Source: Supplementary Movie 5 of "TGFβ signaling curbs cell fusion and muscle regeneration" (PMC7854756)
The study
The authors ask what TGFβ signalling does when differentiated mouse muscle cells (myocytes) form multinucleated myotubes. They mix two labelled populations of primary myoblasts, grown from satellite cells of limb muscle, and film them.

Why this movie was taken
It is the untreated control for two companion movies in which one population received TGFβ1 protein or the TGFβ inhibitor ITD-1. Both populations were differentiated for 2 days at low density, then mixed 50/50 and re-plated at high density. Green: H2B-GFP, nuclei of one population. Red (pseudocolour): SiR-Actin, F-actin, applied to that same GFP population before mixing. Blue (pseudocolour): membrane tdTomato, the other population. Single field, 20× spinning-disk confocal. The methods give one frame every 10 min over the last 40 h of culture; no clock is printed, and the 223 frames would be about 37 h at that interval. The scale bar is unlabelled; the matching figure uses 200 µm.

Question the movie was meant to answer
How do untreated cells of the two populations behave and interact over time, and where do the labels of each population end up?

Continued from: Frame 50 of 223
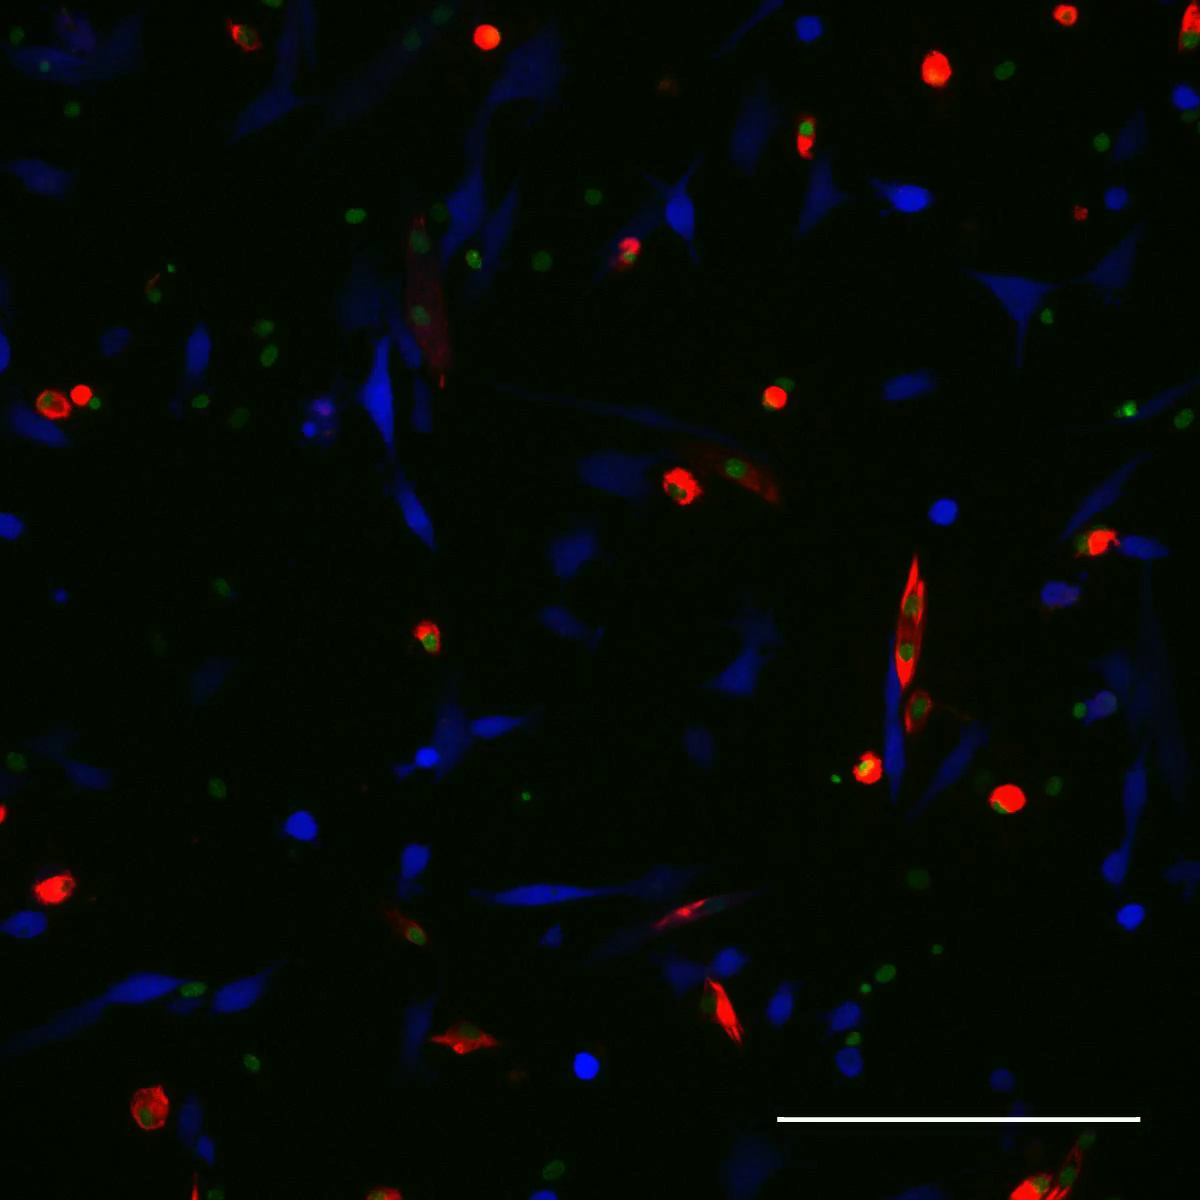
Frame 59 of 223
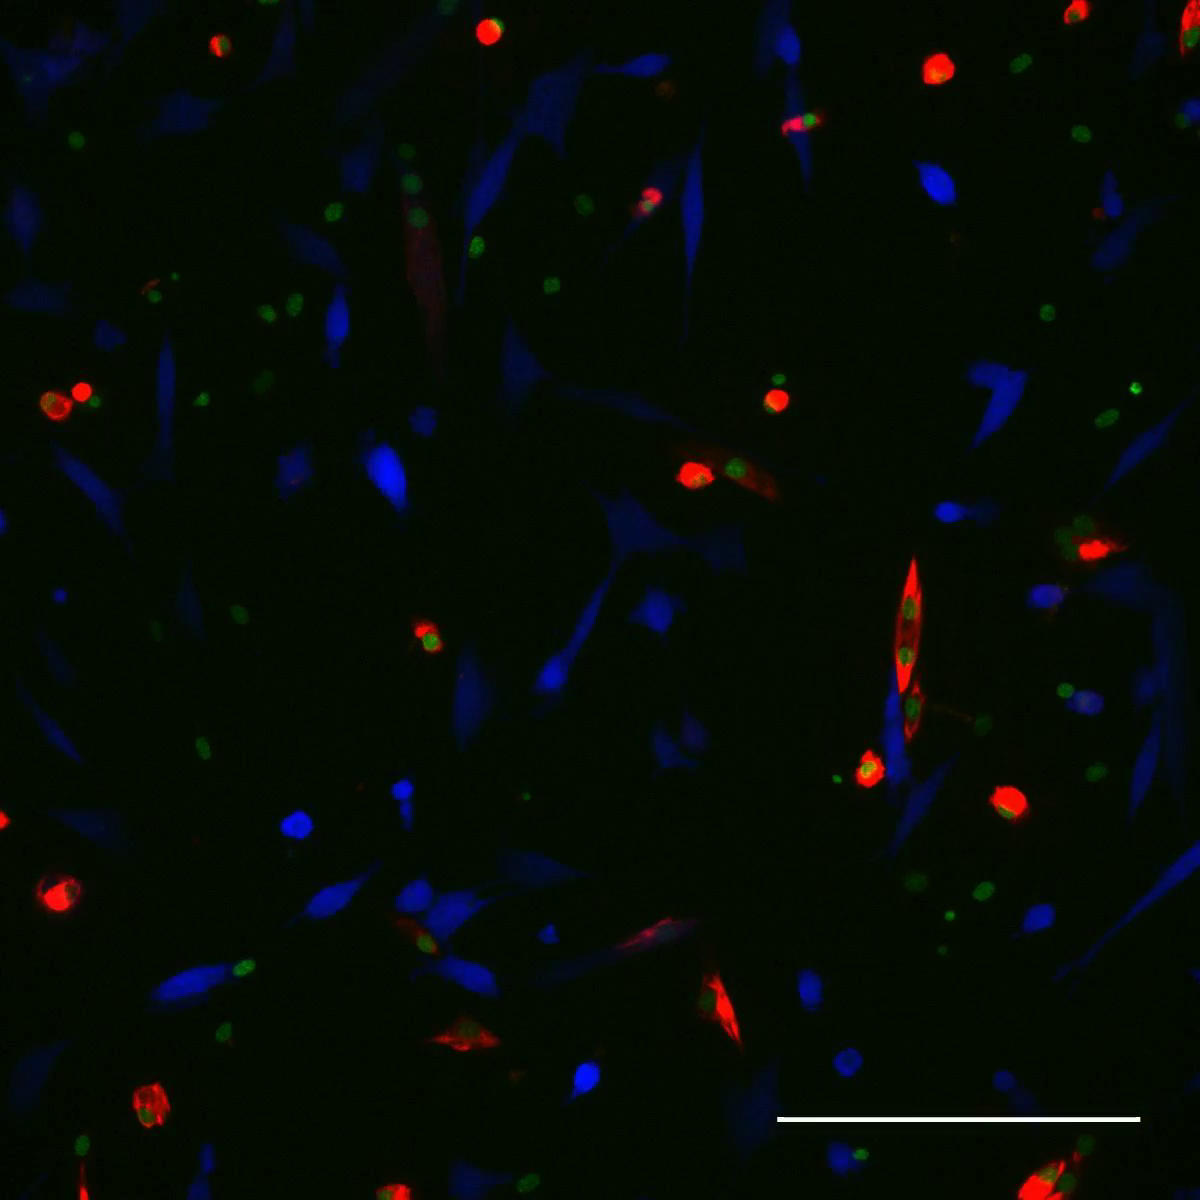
The tdTomato cells are forming end-to-end contacts and then breaking them. Several line up into a chain, but within about an hour a cell at one end pulls away into a separate spindle while the others stay joined. This probably reflects adhesion competing with traction; fusion within the chain cannot be read because the partners share a label.

In the dim SiR-Actin spindle, the two nuclei move to one end and halve their spacing, suggesting transport within a shared cytoplasm. A third H2B-GFP nucleus now lies in line with them, possibly a same-population fusion, though a cell lying over the tip is equally possible.

A new mixed contact has formed near the top edge: an actin-bright cell flattens across a tdTomato spindle, its nucleus alongside. The older actin streak still travels with its tdTomato spindle but dims, consistent with fusion or degradation. The bright binucleate spindle remains unmixed while the small cell at its lower tip elongates alongside it. One tdTomato cell that looked fragmented now has a compact outline, so I am less sure it was dying.

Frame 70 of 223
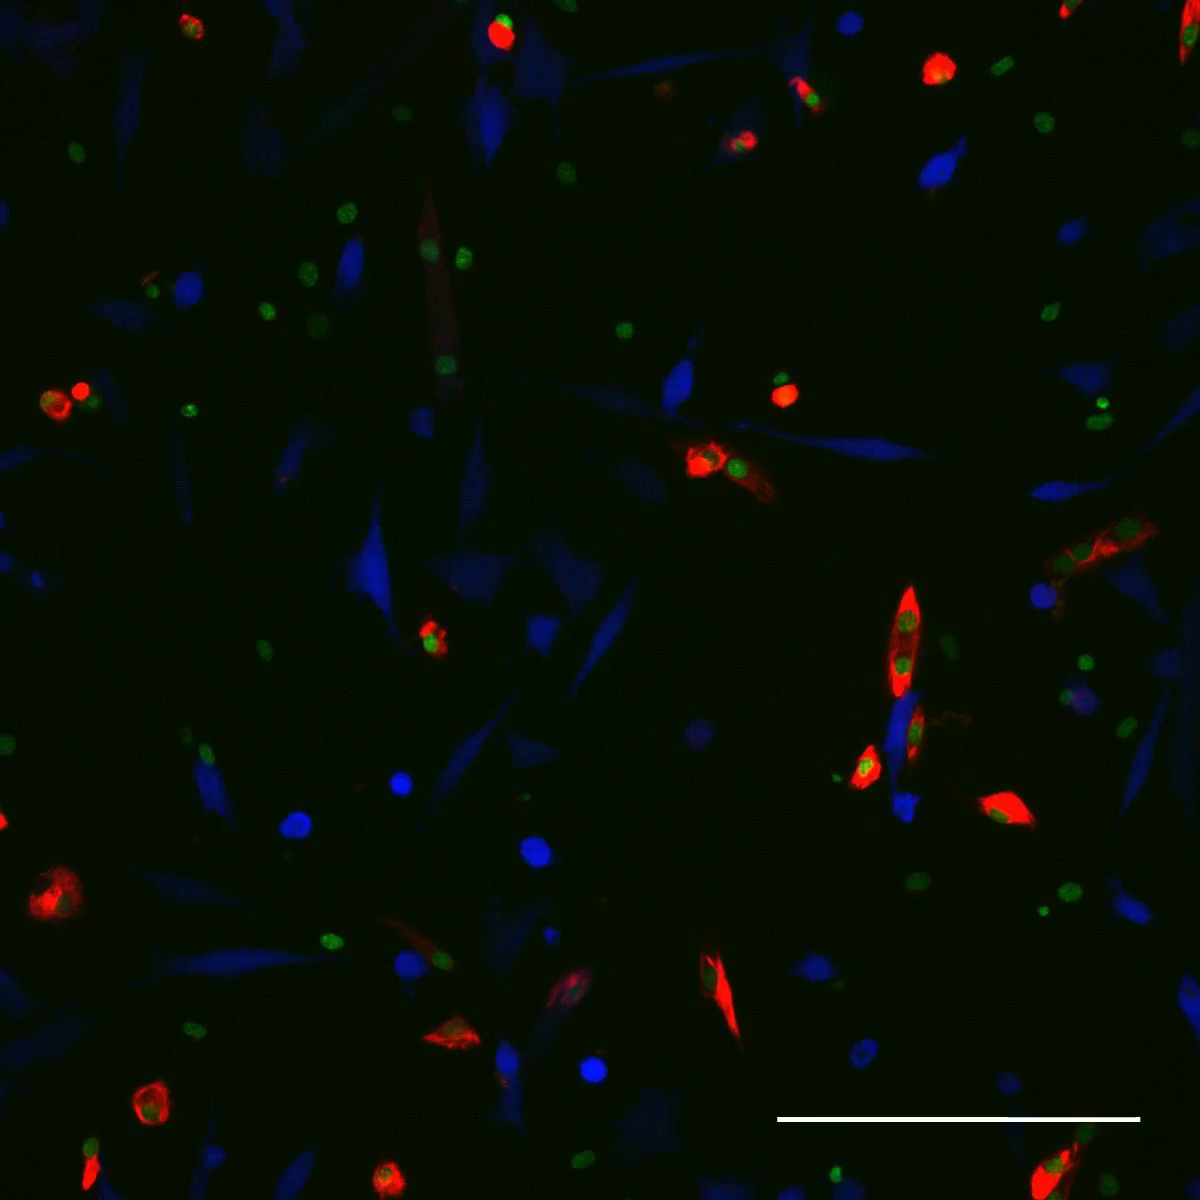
A GFP-population cluster is merging or aligning into a longer structure: over nearly 2 h, the actin-rich cell and dim H2B-GFP nuclei near the right edge stretch into one spindle with about three nuclei in a row. Same-population fusion is likely, though cells packed end to end would look alike.

In the dim SiR-Actin spindle, the two nuclei separate to roughly three times their former spacing, toward opposite ends of one continuous outline. In other work, the motors kinesin-1 and dynein position myonuclei along microtubules [PMC4270490]. The third nucleus has been left behind, so I withdraw the suggested fusion there.

At lower left, a GFP nucleus moves from a tdTomato cell's tip to within its outline, stays about half an hour, then exits. This transient overlap warns against my other overlap-based candidates. The actin streak, now a shorter patch, passes a harder test: patch, tdTomato spindle and dim GFP nucleus have migrated together for hours, which favours a mixed cell over debris uptake. The tdTomato chain has dispersed, and the bright binucleate spindle remains unmixed.

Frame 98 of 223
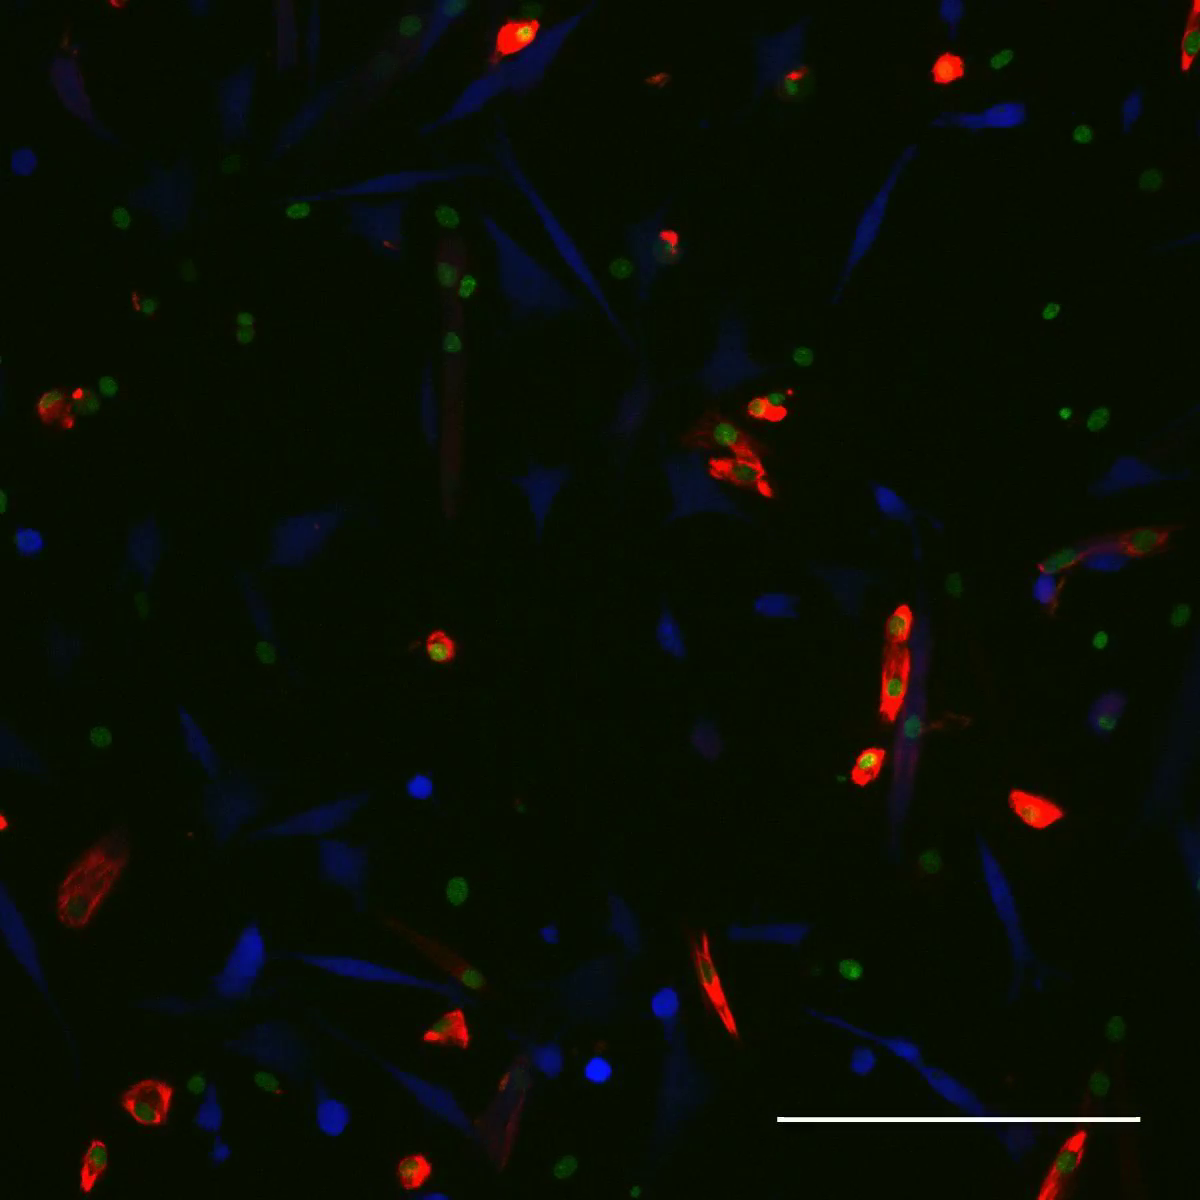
The movie now shows its clearest fusion between populations so far. Just below the bright binucleate spindle, a small actin-rich cell lies against its compact tdTomato neighbour for hours with the labels separate. Then, within one 10-min interval, the tdTomato signal spreads over about 50% more area and falls by about 40% in mean brightness, with little change in total. Over the next hour the actin-rich outline is lost as the pair becomes one long, thin cell, with an H2B-GFP nucleus within it and both tdTomato and diffuse SiR-Actin along its length. Sudden spreading with dilution fits membrane merger better than overlap. The binucleate spindle now lies alongside, still unmixed, so proximity does not make every neighbour fuse.

Lower in the field, the cell carrying the actin streak, its GFP nucleus and tdTomato rounds up, then re-spreads without losing any of them, which supports stable mixing.

In the dim SiR-Actin spindle, the nuclei spread further apart, then one moves rapidly back toward the other, over 50 µm in about 20 min, while the cell stays extended. That supports transport in shared cytoplasm, probably motor-driven.

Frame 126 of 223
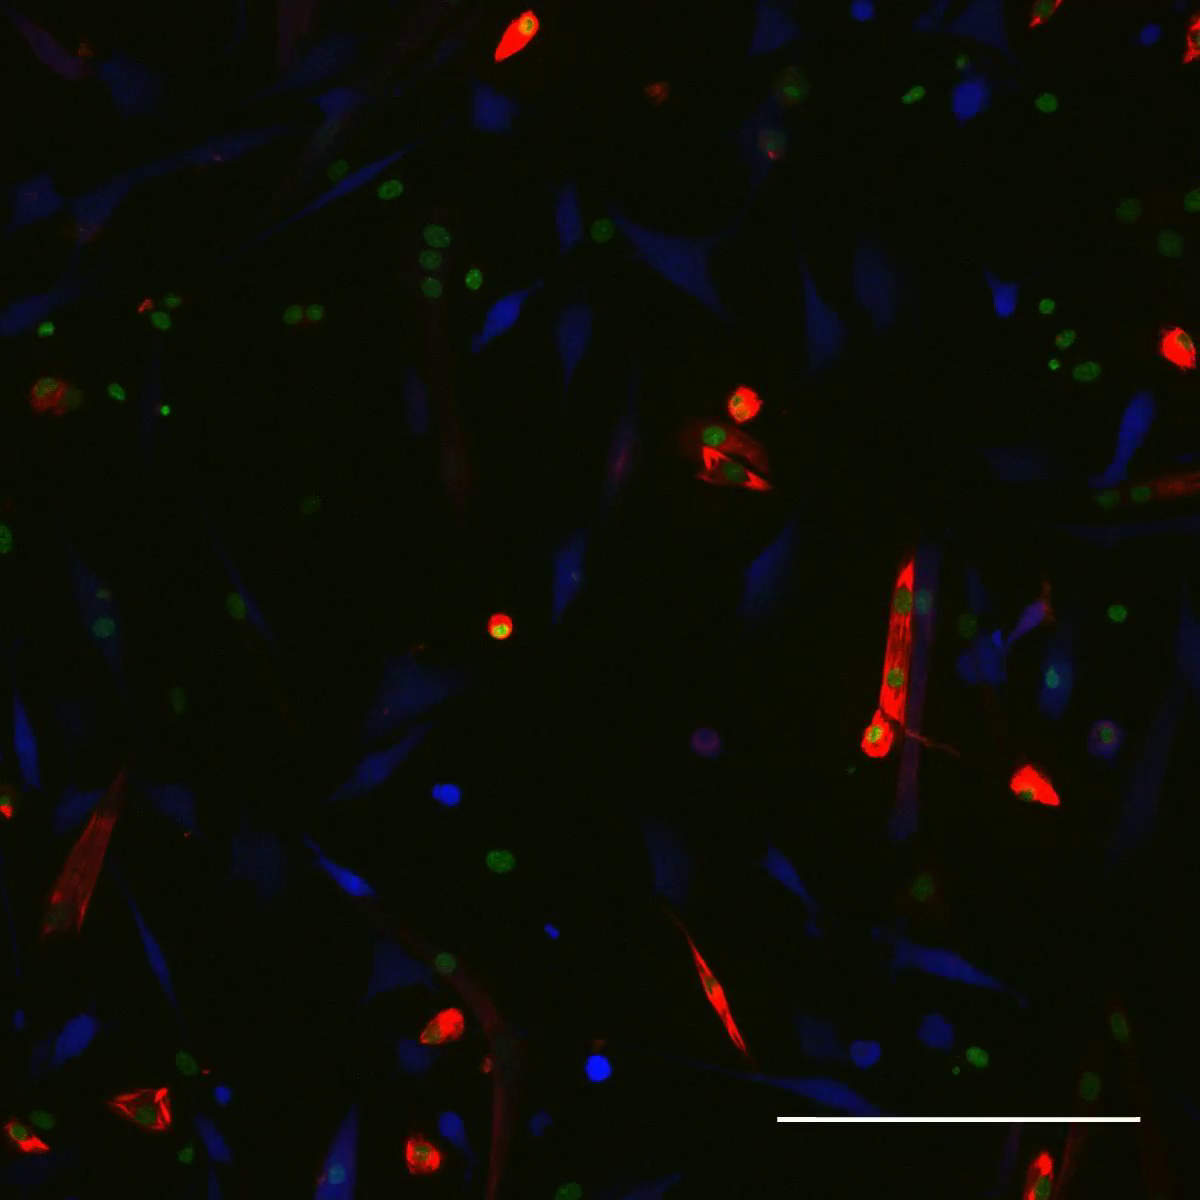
The leading mixed cell now behaves like a true syncytium. Its H2B-GFP nucleus shuttles along the long axis, down slightly, up, back, then up again by roughly 70 µm, always within the tdTomato outline. A separate cell lying on top would be unlikely to track that outline so closely, so the nucleus is probably being moved by motors in shared cytoplasm. A second tdTomato cell carries a GFP nucleus in from the right edge for hours, another likely hybrid.

Near the bottom, a dim SiR-Actin cell and the spindle carrying both labels now form one long, curved structure, suggesting end-to-end fusion, though tight alignment remains possible. In the older dim spindle, nuclei gather at one end, three in a row; the extra one may have joined by fusion or may simply overlap.

The bright binucleate spindle lengthens and touches the small actin-rich cell at its lower tip, yet their outlines stay distinct. At the top edge, an actin-bright cell loses its tdTomato neighbour without mixing. Farther right, another is overlapped by tdTomato cells for about 50 min and then loses its actin within 10 min, leaving a small compact GFP body. That ending favours death or detachment over fusion.

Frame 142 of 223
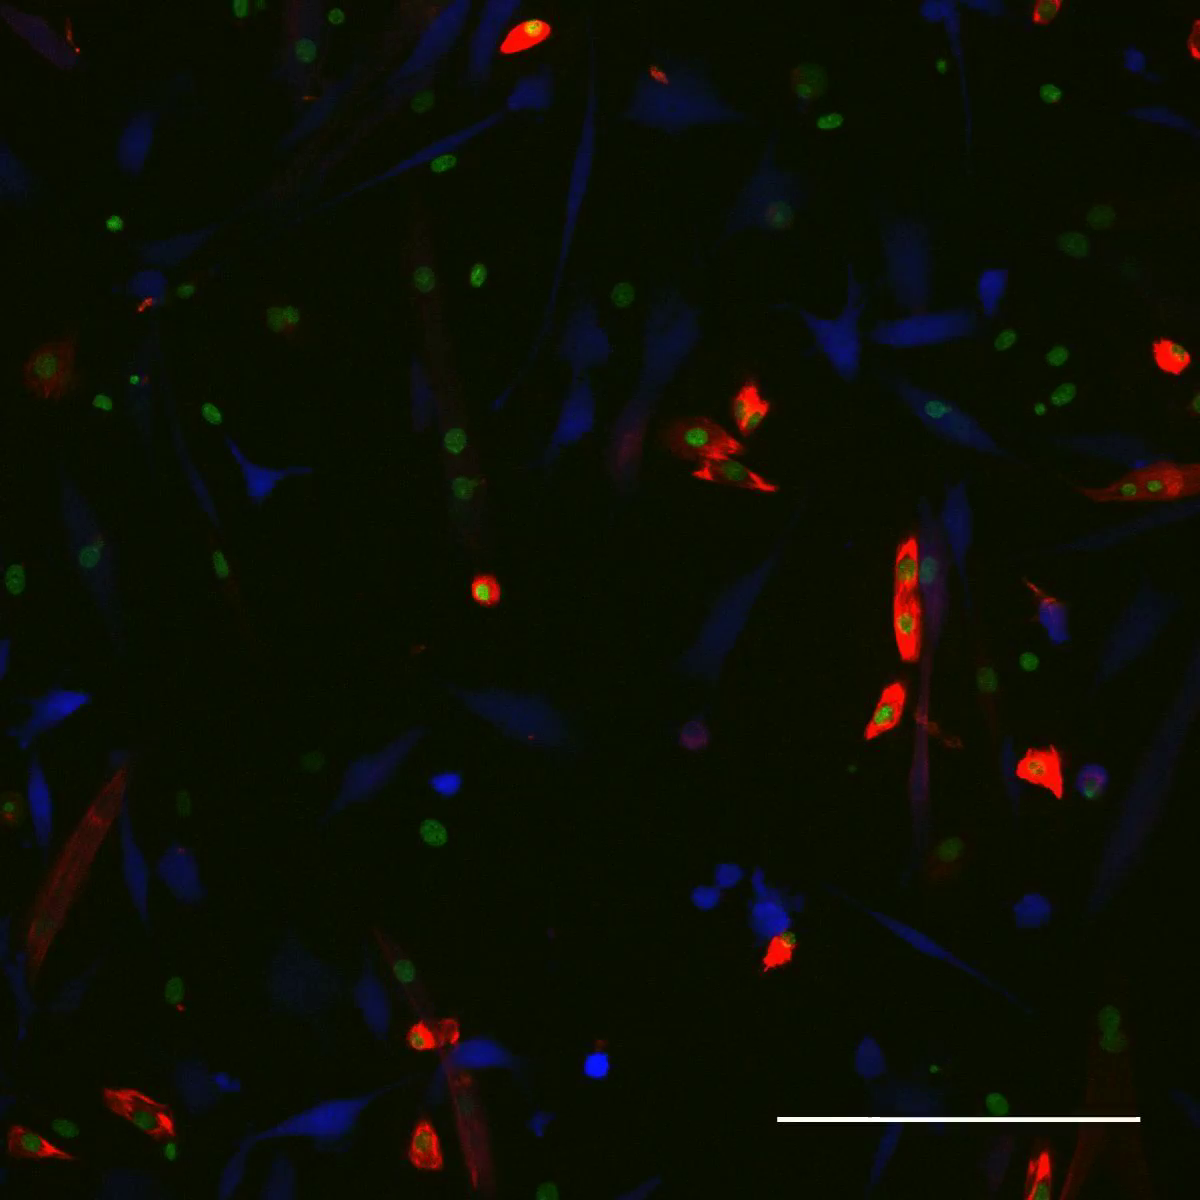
The dim SiR-Actin spindle is now spacing out its nuclei. The three gathered at one end spread along the same faint outline, one staying behind while two end up about 90 and 115 µm away. The third travelling within this outline supports fusion with another GFP-population cell, probably with motor-driven transport in shared cytoplasm. The hybrid that entered from the right edge appears to migrate about 150 µm with its GFP nucleus still inside the tdTomato outline, strengthening the case for stable mixing.

Beside the leading mixed syncytium, the bright binucleate spindle shortens and its small neighbour separates and polarises on its own: hours of contact ended without fusion.

Another actin-bright spindle collapses into a compact body within a single 10-min interval, too fast for ordinary migration and probably contractile failure of its adhesions. tdTomato cells then reach it, and it is displaced with them, labels still separate, suggesting adhesion and dragging. Near the bottom, an actin-bright cell spreads across the curved mixed structure, a new but unproven fusion candidate.

